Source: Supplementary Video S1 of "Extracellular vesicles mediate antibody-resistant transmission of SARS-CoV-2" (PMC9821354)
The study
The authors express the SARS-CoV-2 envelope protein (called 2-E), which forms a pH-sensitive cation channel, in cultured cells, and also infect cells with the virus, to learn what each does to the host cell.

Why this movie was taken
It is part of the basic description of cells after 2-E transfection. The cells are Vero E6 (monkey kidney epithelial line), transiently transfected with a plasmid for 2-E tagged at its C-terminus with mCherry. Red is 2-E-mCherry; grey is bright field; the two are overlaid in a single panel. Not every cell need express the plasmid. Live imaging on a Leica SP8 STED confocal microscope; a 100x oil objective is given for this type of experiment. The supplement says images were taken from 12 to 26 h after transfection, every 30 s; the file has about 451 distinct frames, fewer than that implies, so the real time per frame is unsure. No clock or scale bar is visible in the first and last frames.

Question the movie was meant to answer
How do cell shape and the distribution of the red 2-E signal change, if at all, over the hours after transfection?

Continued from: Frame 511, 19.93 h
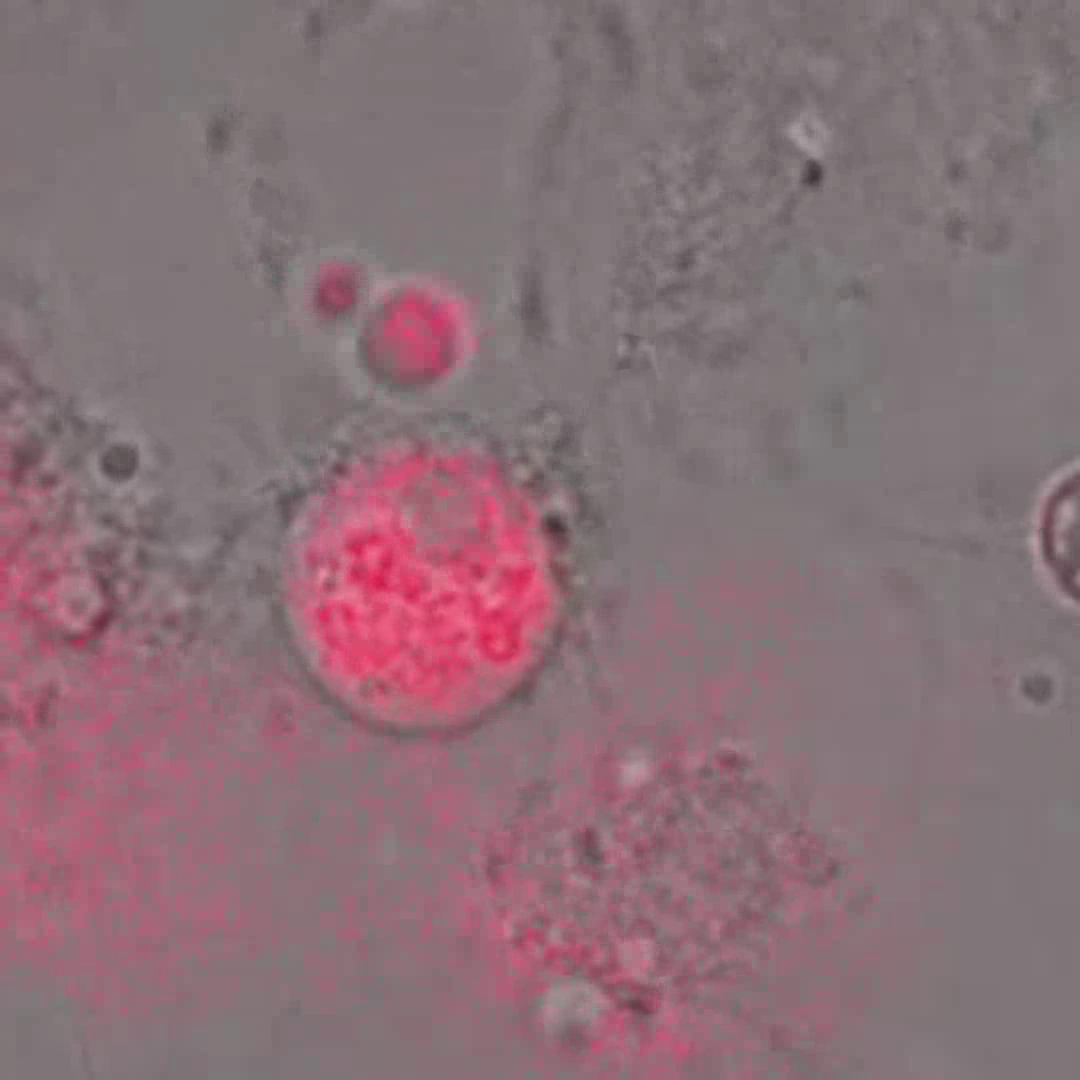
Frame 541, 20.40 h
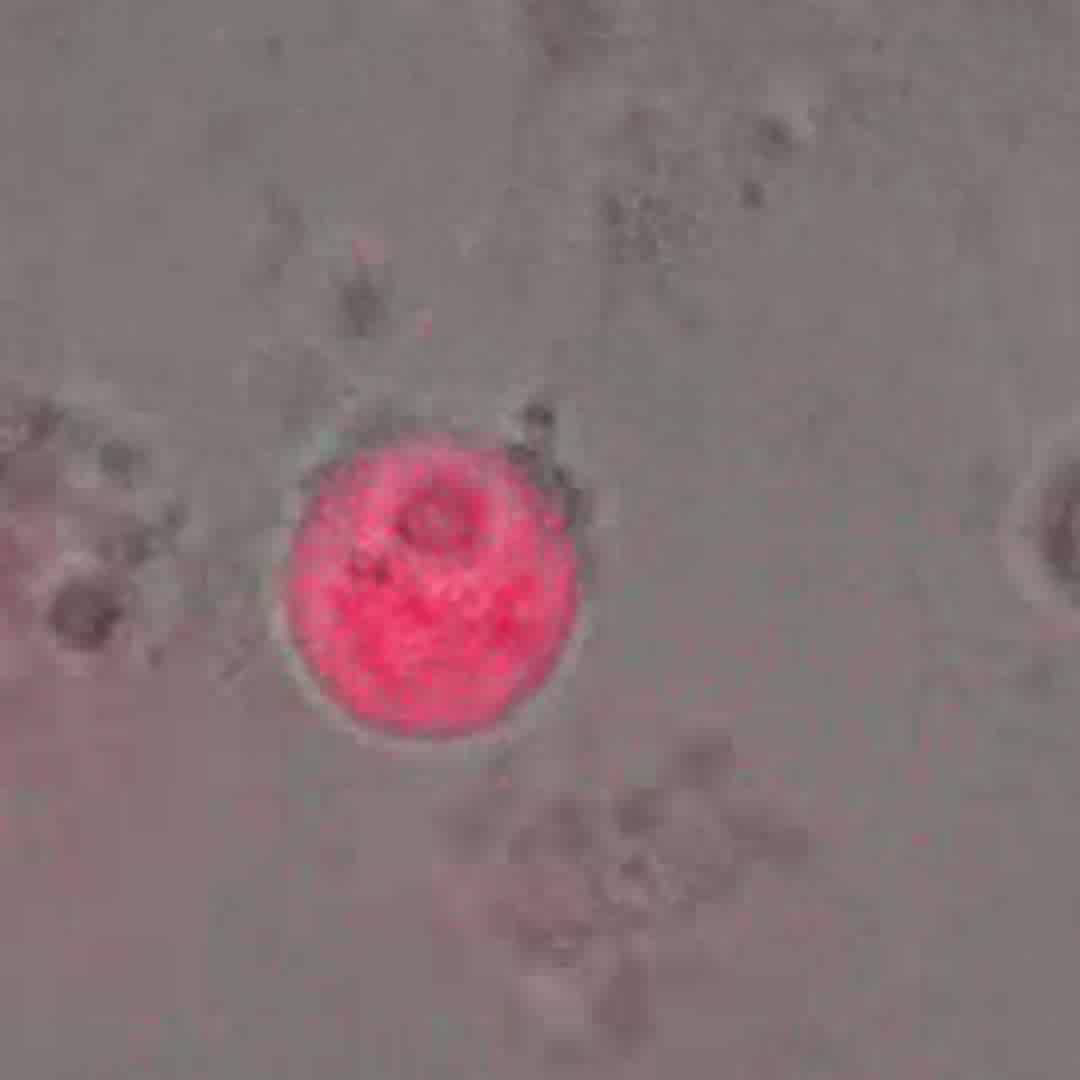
The rounded cell keeps its sealed-looking, membrane-packed form, and its largest bleb is now gone. That bleb disappears between 19.93 and 20.01 h and does not return. Focus shifts then too, but the smaller bleb beside it only blurs and remains visible, so the large one probably floated away or burst; either fits the free vesicle inferred earlier. The cell body neither collapses nor swells.

From 20.01 to 20.32 h the eccentric inner body has a sharp, smooth border and a constant size, with 2-E-mCherry packed around it, so it is not a vacuole that is still swelling; a stable vacuole or a shrunken nucleus remains possible. The dark granules beside it barely move, suggesting that organelle transport has slowed or the crowded contents are jammed. The clumping and paler rim at 19.93 h now look mainly focal, as 2-E again fills most of the profile.

At 20.40 h focus probably rises above the flat cells, whose 2-E fades together while the tall rounded cell stays bright.

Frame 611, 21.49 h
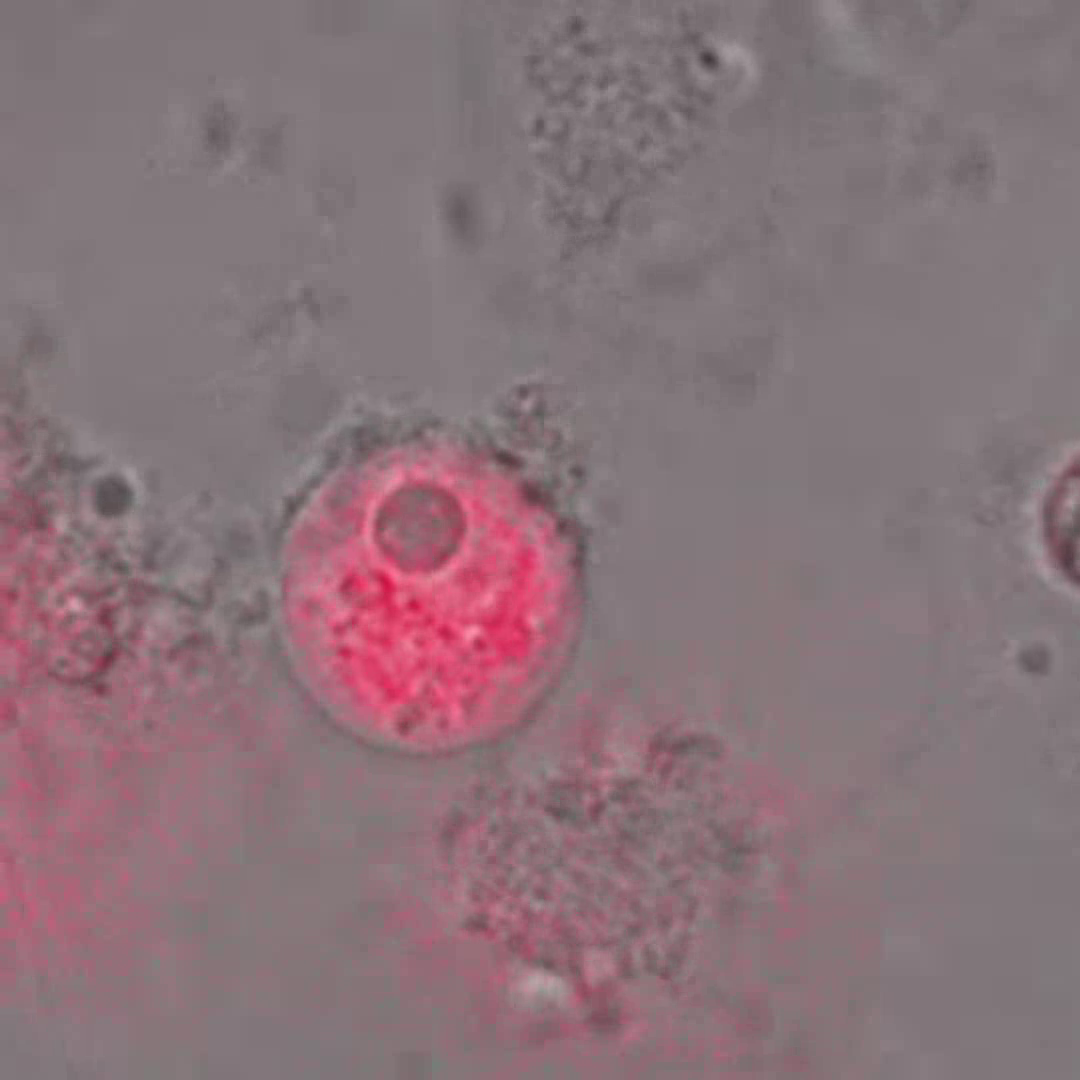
The rounded cell stays whole, but its 2-E-bearing membranes now seem to be drawing away from the surface. At similar focal depths, 20.59 and 21.49 h, 2-E-mCherry becomes a coarser, dense central mass inside a wider pale rim, so the earlier rim was perhaps not entirely focal. The cell's diameter grows by about 5%, so slow water entry into the outer cytoplasm, as expected with failing ion control, is possible but close to measurement error. Collapse of ER and organelles toward the centre would also fit. The retained outline still argues against gross lysis. The last labelled bleb beside the cell is gone by about 20.6 h and no new one forms, so blebbing appears to have ended.

The eccentric inner body keeps its size and excludes most 2-E. A smaller ringed body beside it resembles a vesicle, which makes a vacuole somewhat more plausible, without excluding a shrunken nucleus.

The unlabelled upper cell's granular centre shifts steadily away while the rounded cell hardly moves, suggesting it still crawls. The neighbouring sphere comes and goes with focus, and no flat cell rounds up.

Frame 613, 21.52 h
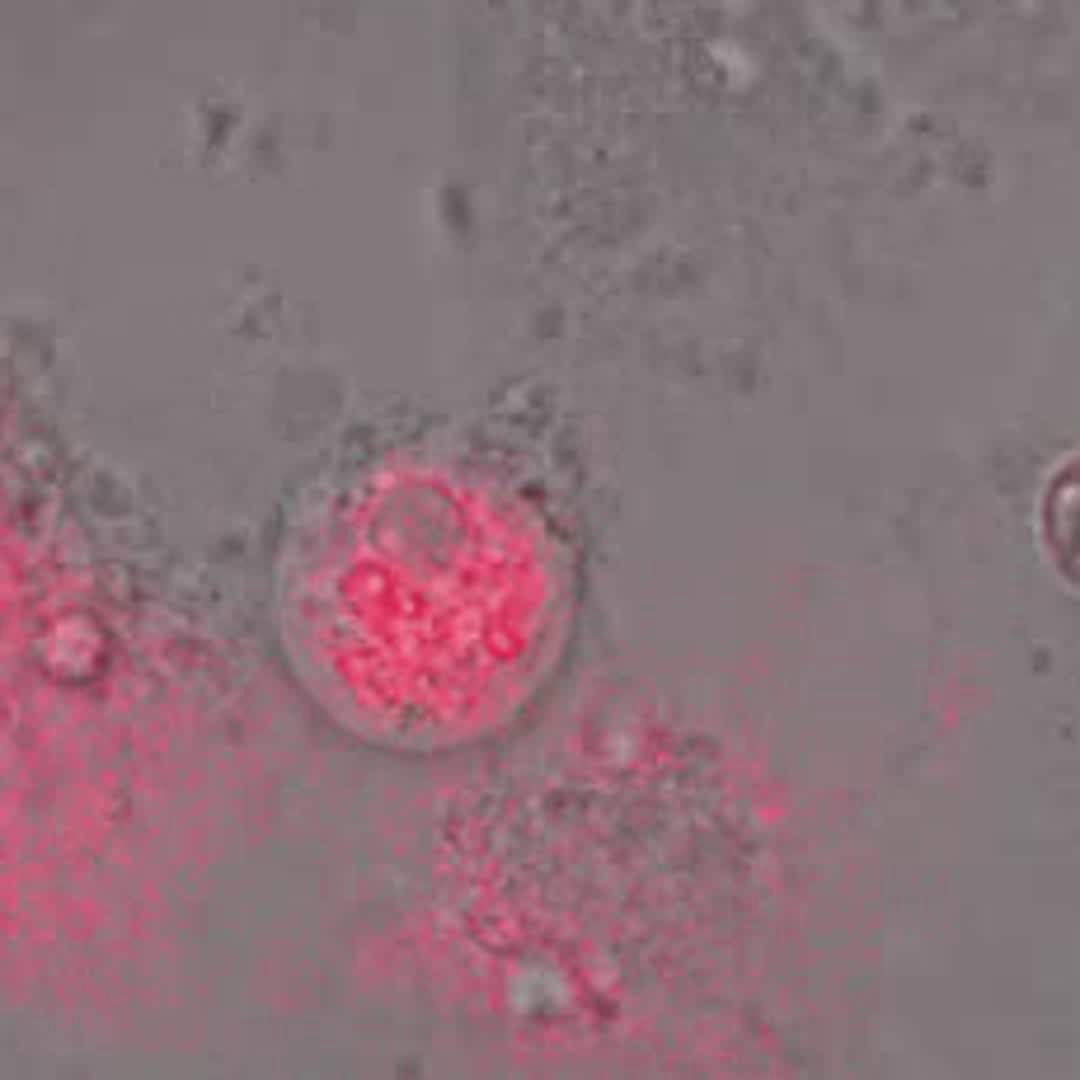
The cells probably kept their state through another focus jump, this time down toward the sheet. Within a minute or so 2-E-mCherry strengthens in both flat expressing cells as the unlabelled cell's granules fade, too fast and too coordinated for new synthesis.

In the rounded cell, 2-E now fills a coarse central mass inside an even wider pale rim, while the outline keeps its size. A thin fluorescence section below a sphere's equator would look smaller than its bright-field outline, so the rim may be partly geometric, and the earlier idea that membranes are drawing away from the surface is less secure. Within the mass, 2-E crowds around several small vesicle-like bodies, suggesting swollen endomembrane compartments, although they may have been there before. The eccentric body loses its crisp border as 2-E encroaches on it, as expected if the section now nears its lower side.

In the labelled neighbour, one sphere blurs as another sharpens, so its vesicles probably lie at different heights.

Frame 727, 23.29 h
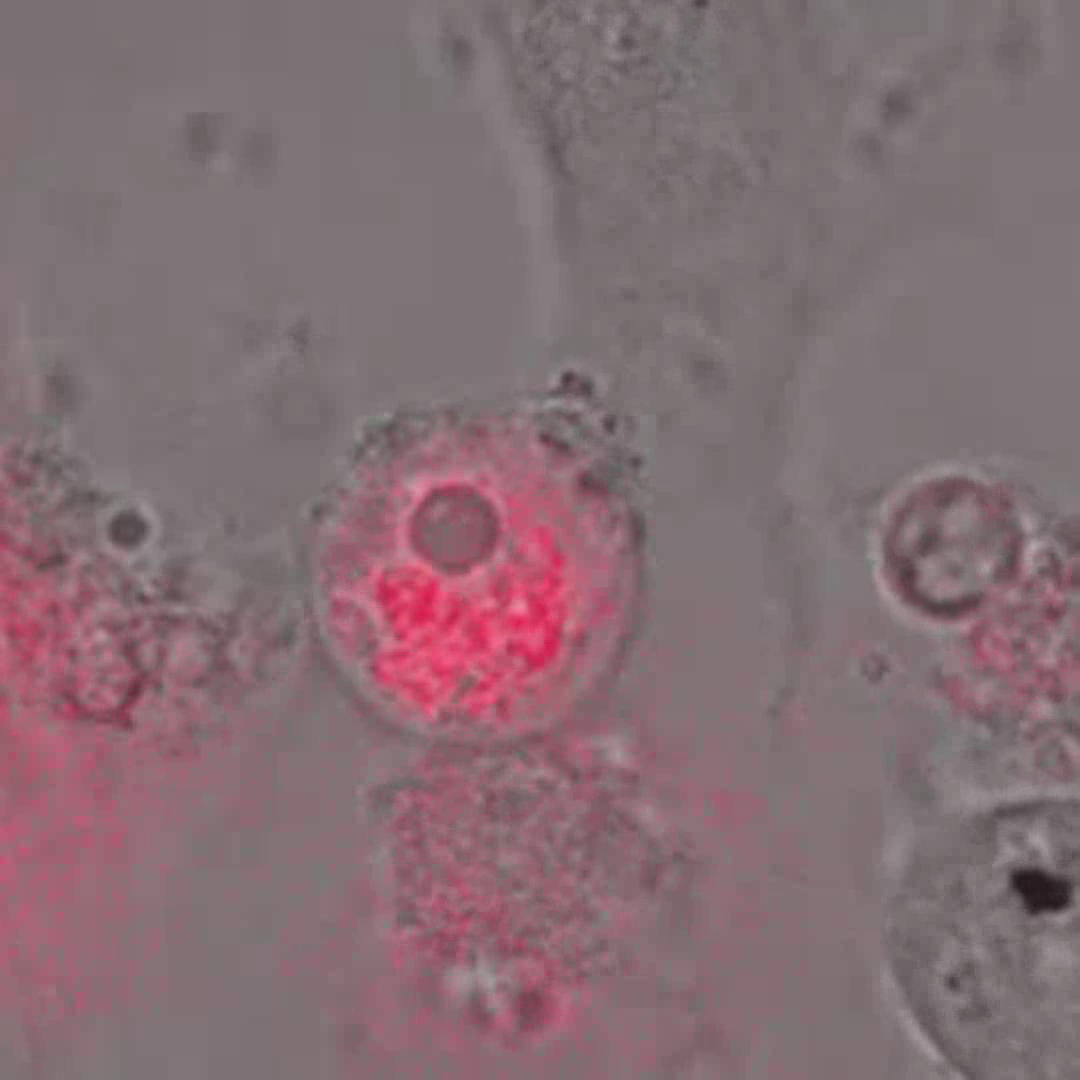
The rounded cell now appears to be swelling slowly while staying whole. Its outline widens by roughly a tenth, mostly after 22.11 h, and dense 2-E-mCherry occupies a smaller share of it, with fainter signal in the outer cytoplasm. Water entry through failing ion control is plausible; flattening or a different section could contribute. The inner body becomes sharply round and evenly dark with a thin 2-E outline, but does not grow. A membrane-bound vacuole fits well, though a condensed nucleus inside a 2-E-bearing envelope also does, and no other nucleus-like body shows in this cell.

The neighbours are moving independently. The unlabelled upper cell's granular centre draws away, leaving long, smooth margins like an elongating trailing region, so it is still motile. The far rounded body moves toward the sheet with faintly labelled granular material beside it; it is about two-thirds as wide as the nucleus was before the 16.3 h collapse and has stopped shrinking, as expected of a condensed nucleus in a contracted cell. Small debris hardly shifts, which argues against stage drift. From 22.70 h a large, pale cell without evident 2-E enters beside it, with a smooth advancing margin, so it is probably crawling in; the dark clump seen on it could lie on or in the cell and does not by itself show injury.

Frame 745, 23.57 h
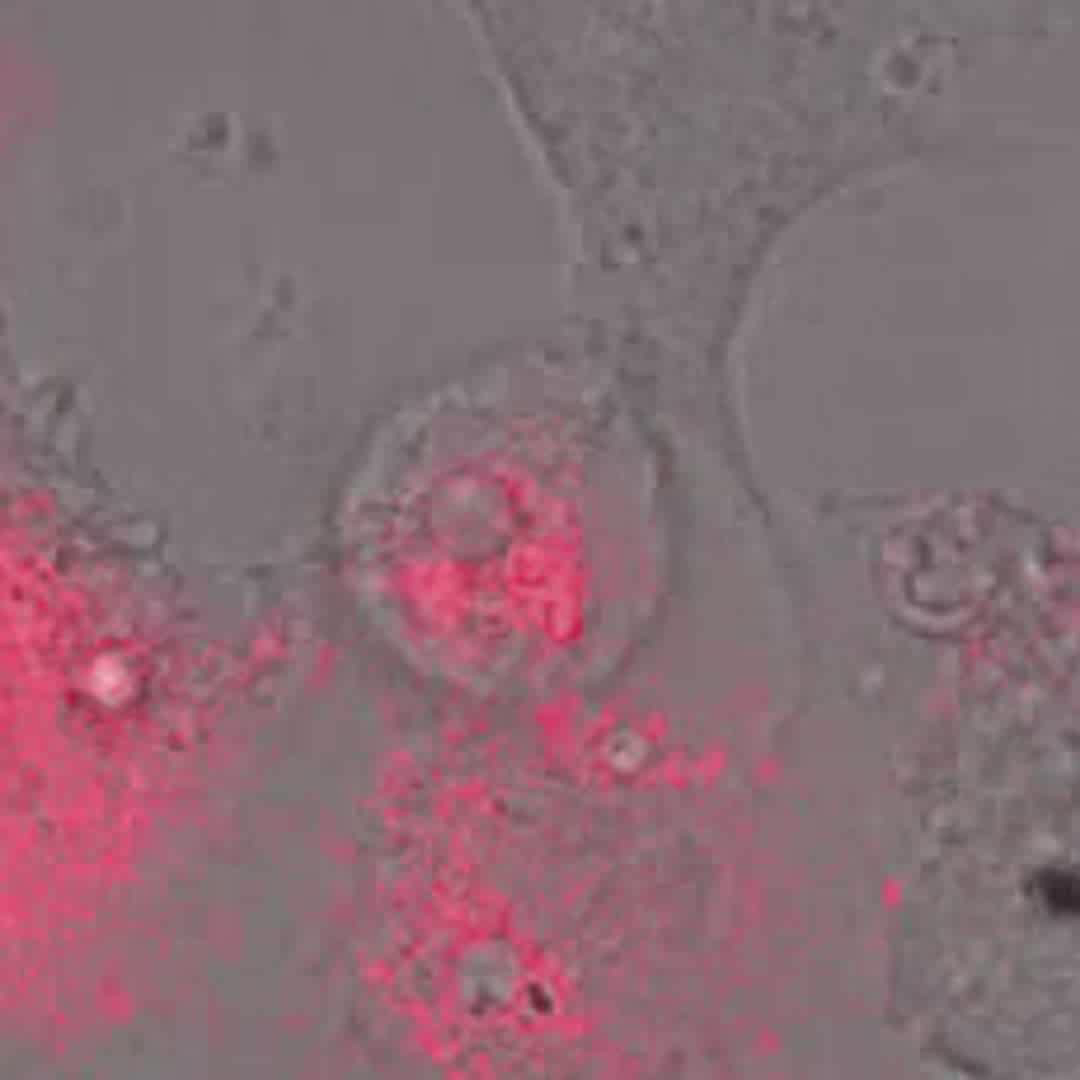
The cells probably held their state: nothing measurable changes until 23.53 h, then focus drops toward the sheet by 23.57 h. 2-E-mCherry strengthens in all the flat expressing cells together while the rounded cell's signal shrinks, too fast for synthesis or transfer of protein.

The lower plane shows that the flat expressers still keep 2-E on internal membranes, as haze and discrete puncta. In the cell below the rounded one, puncta crowd around clear, vesicle-like bodies, which suits endomembrane compartments, though no marker identifies them.

The unlabelled upper cell now has crisp, inward-curved margins, one continuing past the rounded cell. Such arcs usually mean actomyosin tension between adhesions, so it is probably still anchored and contractile.

The rounded cell keeps its width, but its 2-E breaks into smaller masses and its inner body loses its sharp border. The shrinking 2-E share cited as evidence of swelling therefore depends partly on depth. Its small lateral shift, larger than that of nearby debris, fits weak attachment.

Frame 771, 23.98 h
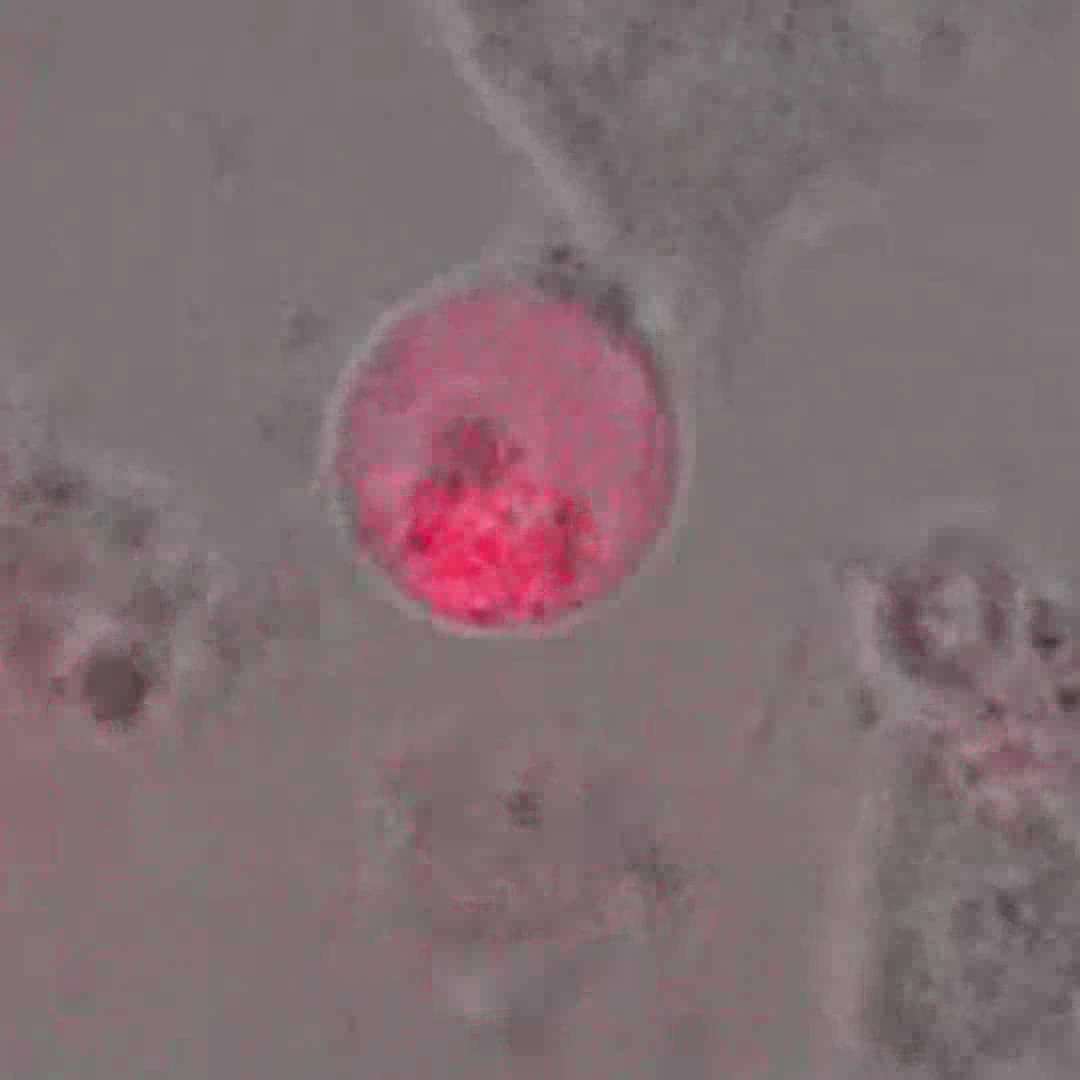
The rounded cell is being carried toward the unlabelled upper cell, by about a fifth of its own width. Its outline, inner body and the granular cluster at their contact shift together over several steps, while the neighbour's sphere stays put, so neither focus nor stage drift explains this. The upper cell may be pulling it through a remaining contact, or it may be rolling on weak adhesions.

Before focus rises sharply at 23.98 h, 2-E-mCherry rings the inner body and small round lumens in the dense mass. This strengthens the case for 2-E in the membranes of dilated compartments. In the higher plane, fainter, even signal nearly reaches the cell edge, so the pale rim was largely depth-dependent. The cell is neither clearly swelling nor lysed, and the flat cells' fading is focal.

The large pale cell's margin edges inward while its dark clump leaves view the other way, so the clump was probably debris and this cell looks motile rather than injured.

